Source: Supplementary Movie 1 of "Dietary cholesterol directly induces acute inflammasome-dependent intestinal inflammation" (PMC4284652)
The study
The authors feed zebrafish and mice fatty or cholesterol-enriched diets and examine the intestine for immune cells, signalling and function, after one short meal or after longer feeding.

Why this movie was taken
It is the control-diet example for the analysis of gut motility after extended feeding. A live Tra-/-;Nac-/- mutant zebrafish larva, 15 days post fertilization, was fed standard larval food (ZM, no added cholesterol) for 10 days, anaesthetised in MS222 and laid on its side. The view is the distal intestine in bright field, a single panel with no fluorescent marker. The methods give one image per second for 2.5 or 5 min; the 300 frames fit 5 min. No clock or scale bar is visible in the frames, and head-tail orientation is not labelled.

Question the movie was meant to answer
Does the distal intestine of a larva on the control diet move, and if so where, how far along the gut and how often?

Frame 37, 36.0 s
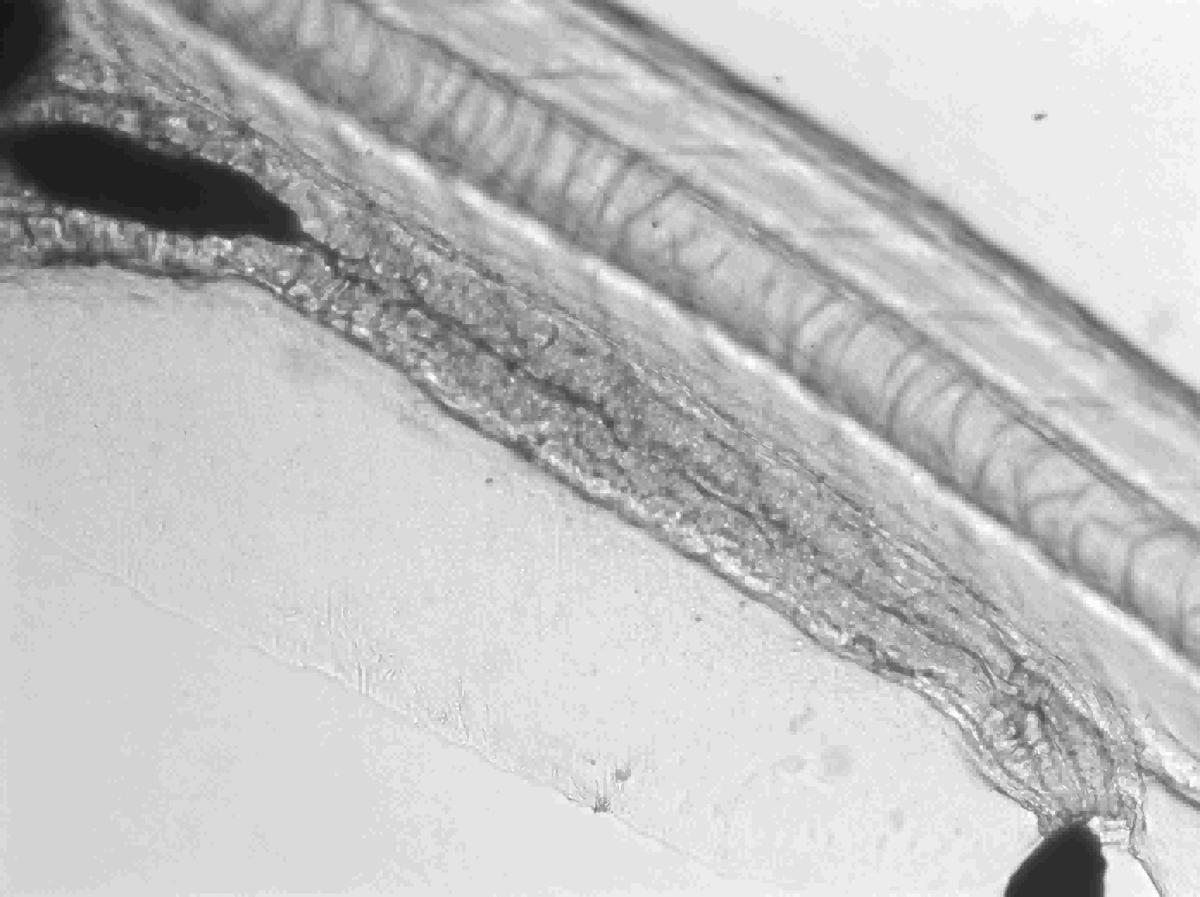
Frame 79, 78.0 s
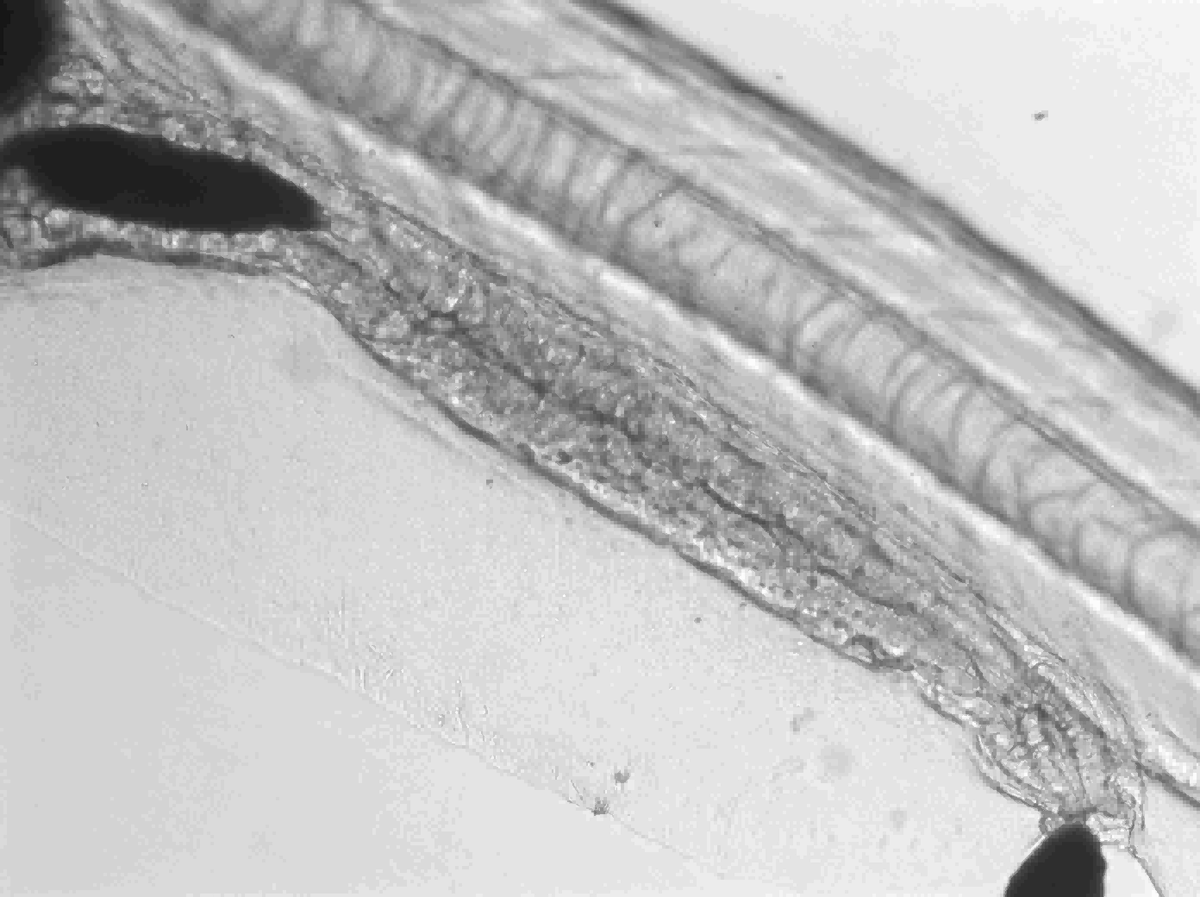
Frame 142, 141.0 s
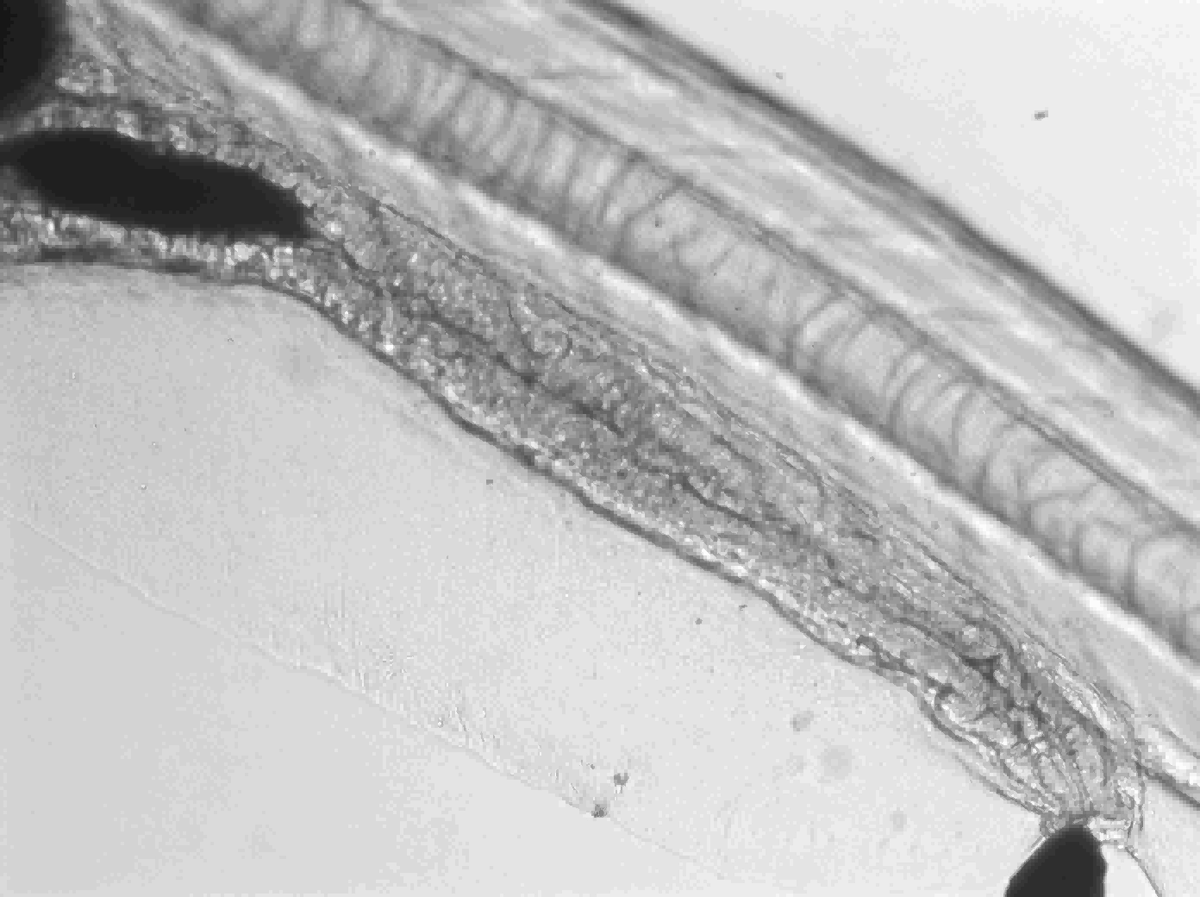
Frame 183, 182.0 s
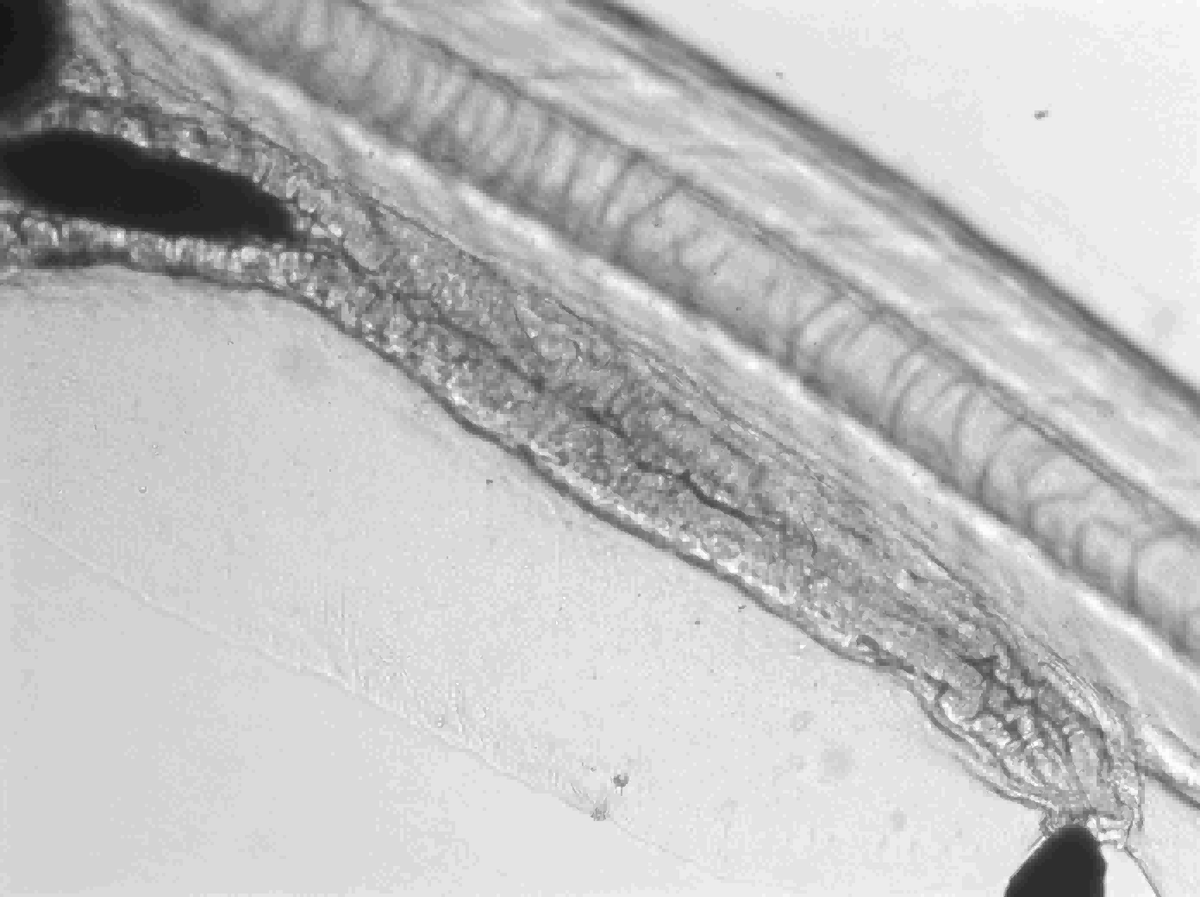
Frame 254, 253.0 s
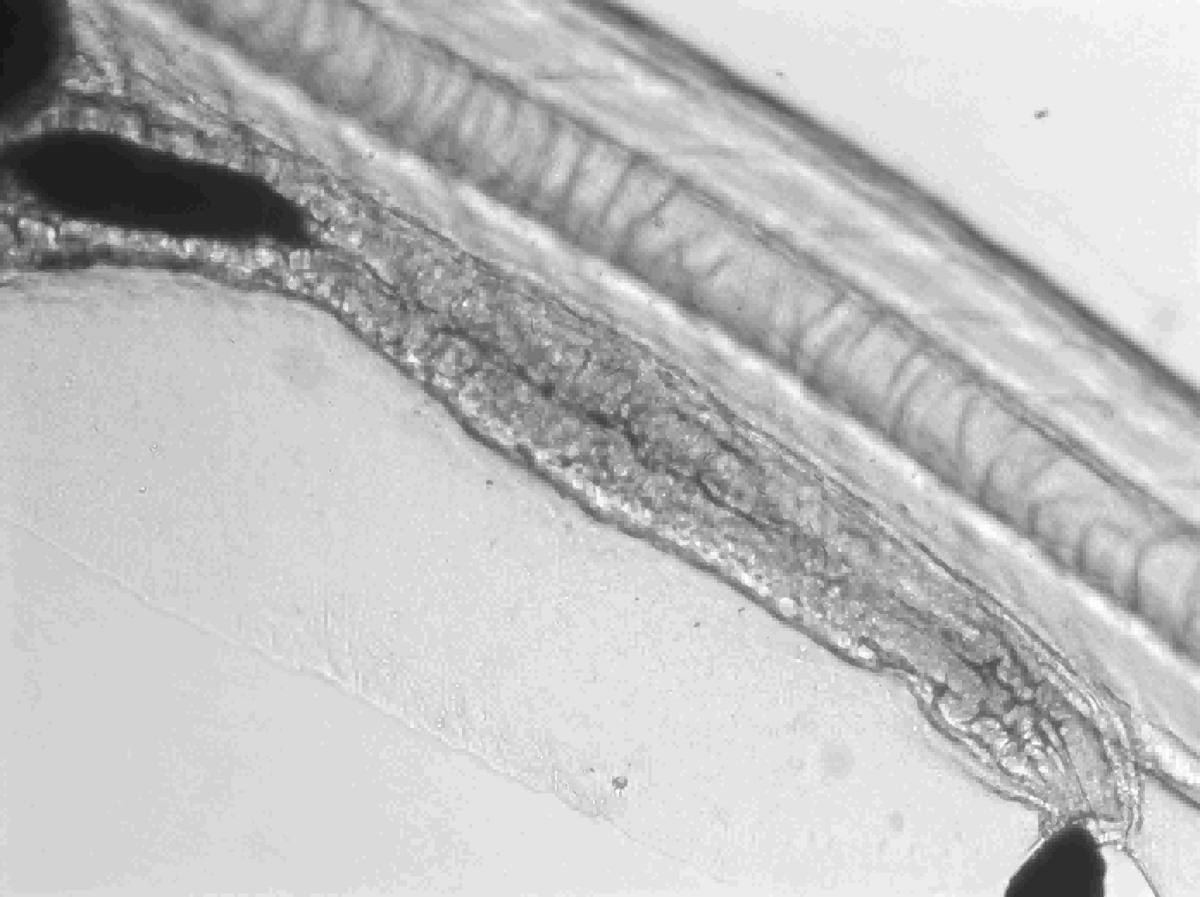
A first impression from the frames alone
Two opposite contraction rhythms meet at the bolus tip in about a 3:1 ratio. Seen: vent-ward waves begin just beyond the bolus tip about every 37 s. Shallow ripples run headward from near the same place about every 12 s, and from about 190 to 265 s every third ripple leaves as a vent-ward wave sets out. Established: zebrafish gut can send contractions both ways from the mid-intestine, attributed to pacemaker cells and enteric nerves. Inference: a single initiation zone, perhaps set by stretch at the bolus edge, may fire every 12 s while the collapsed segment follows only one beat in three (conduction block or a longer refractory period). Two independent oscillators with a near-integer ratio would look similar over so few cycles. The waves also keep their schedule between about 105 and 190 s, when the ripples are weak, which argues against the waves needing strong ripples.

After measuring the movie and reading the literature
Two unlocked gut rhythms meet near gut contents
In two young zebrafish filmed once each, slow squeezes heading to the vent and roughly three-times-faster ripples heading to the head arise in neighbouring stretches of gut, but the fast rhythm steadily slips against the slow one, so one is not simply every third beat of the other.

The larval gut in this movie does two things at once. Beside the bolus, shallow ripples run headward (16 of 18 detected events); from about the bolus tip, constrictions run vent-ward (8 of 8). Maps of wall motion show both, with periods of 11.8 and 37.0 s. The territories meet within about 30 px of the tip, and the waves keep time while the ripples are weak. That much of the observation stands, except that the waves start at or slightly headward of the tip.

The 3:1 relation does not stand. Three ripples take about 35.5 s, not 37, and the excess accumulates: across 8 waves the phase walks through about one ripple cycle (R 0.10; a simulated lock gives 0.69-0.95). This does not depend on the stretch where ripples fade. Inside single bouts there are 3.27 (95% 3.15-3.40) and 3.16 (3.03-3.28) ripples per wave. The later figure covers the window in which the reader saw locking; with three waves, slow slip passes for a lock. Varying conduction block predicts two sizes of wave interval, and 0 of 7 are near the longer one.

One result went against this. Close to the junction, two of three signals looked locked (R 0.72 and 0.80). Removing wave-locked motion restores a non-integer count there, but would erase a real lock too; the radial signal at that site has only 6% of its ripple-band variance locked. A weak local coupling remains possible.

The cholesterol-fed larva, the only other movie, has the same arrangement (14 of 14 ripples headward, 9 of 9 waves vent-ward), at 2.7-2.9 ripples per wave in 5 of 5 clear intervals, slipping the other way. Its ripples end well headward of the dark bolus tip, which weakens stretch at the tip as the cause, though its contents are diffuse.

So, in these two larvae, the best reading is two separately timed rhythms side by side. Cause is untested: bright field cannot say whether ICC, neurons or muscle keep time, nor exclude weak coupling. With one larva per diet, nothing follows about diet.

The paper measures only anterograde wave length (Fig. 7c-i; text); Supplementary Fig. 13 is the protocol and vein lipid. The nearest paper opened (PMC8821699) has spread both ways from the oral side of the bolus and a separate regular caudal rhythm; mouse gut shows slip between frequency plateaux. What is left as new is the measured slip between opposite rhythms, a modest addition; the integer-ratio mechanism is not supported.

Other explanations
1. One 12 s initiation zone with fixed 3:1 block (the reader's reading). For: ratio near 3, touching territories, apparent locking of two signals near the junction. Against: R 0.10 against 0.69-0.95 for a simulated lock; both bouts exclude 3.0; HCD ratio 2.77-2.79. About 5%.
2. 3:1 lock with a slip only in the weak period. Against: slip is already present within the early and late bouts, the late one narrowly. About 3%.
3. Varying block (3:1 with 4:1, or 2:1 with 3:1). Predicts wave intervals of 35.5 or 47.4 s (main) and 20.6 or 30.9 s (HCD); 0 of 7 and 0 of 8 intervals are near the other value (34.1-38.1 s; 27.6-29.8 s). About 1%.
4. Weakly coupled oscillators that slip while nudging each other. For: shared border; ripples strong at two waves (80 and 229 s). Against: ripples are weak at other waves, and no period modulation was found, though no dedicated test with adequate power was possible. About 10%.
5. Stretch at the bolus edge sets the site. For: border within about 30 px of the tip in the main larva. Against: in the HCD larva ripples end at about 180-250 px with the dark tip at 420 px; its contents are diffuse, so this is 1 of 2 larvae with a caveat. Untested by manipulation.
6. Artefact (compression, passive tugging). Against: opposite slopes in 16 of 18 ripples and 8 of 8 waves, repeated in a second movie. About 1%.

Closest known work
NEAREST: PMC8821699 (Sci Rep 2022; opened by keyword), zebrafish larval distal gut. Same: strong Ca2+ events begin at the oral side of the bolus and spread both ways (mean interval 175 s), alongside a separate regular weak caudal rhythm of 1.1-1.7 cycles/min, bolus or not. Our 37 s and 28.5 s waves (1.6 and 2.1 per min) are near that rhythm. Differs: no headward 10-12 s train and no ratio or phase test in the passages read. Left as new: the measured slip between a fast headward and a slow vent-ward rhythm.
PMC7859111 (review; opened): citing Holmberg 2003, contractions spread both ways from mid-intestine; no phase relation. Holmberg 2003/2007 themselves not opened (not found in the open corpus), so they could contain it.
PMC11611181 (PLoS One 2024; opened): kymographs at 7 dpf, retrograde in anterior and anterograde in mid gut, analysed separately.
PMC7494877 (Sci Rep 2020; opened): mouse intestine; neighbouring frequency plateaux desynchronise with phase slip. Same principle; other species and same-direction waves.
PMC6357389, PMC11602112: opened; contraction frequencies, no pairing.

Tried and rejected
- Global alignment on the notochord: rejected; its 2.8 px jumps are regional and not simultaneous.
- Thresholded ventral edge: broken by debris and baseline shifts; not used for timing.
- Wave spectrum at 440-1020 px peaked at 18.6 s, a second harmonic from pull and recoil; event times used.
- Automatic HCD speeds hit the search limit and did not separate directions well (ripples 1.567 against 1.469, waves 0.381 against 0.393). Event-by-event tracking replaced this.
- Phase near the junction: looked locked in 2 of 3 signals (R 0.72, 0.80); after wave-locked removal R 0.00 and 0.11, but R is biased low by that removal.
- HCD before about 58 s has bulk motion and was excluded; HCD ripples fade after about 205 s, and late phase counts there are unreliable (for example 1.05).

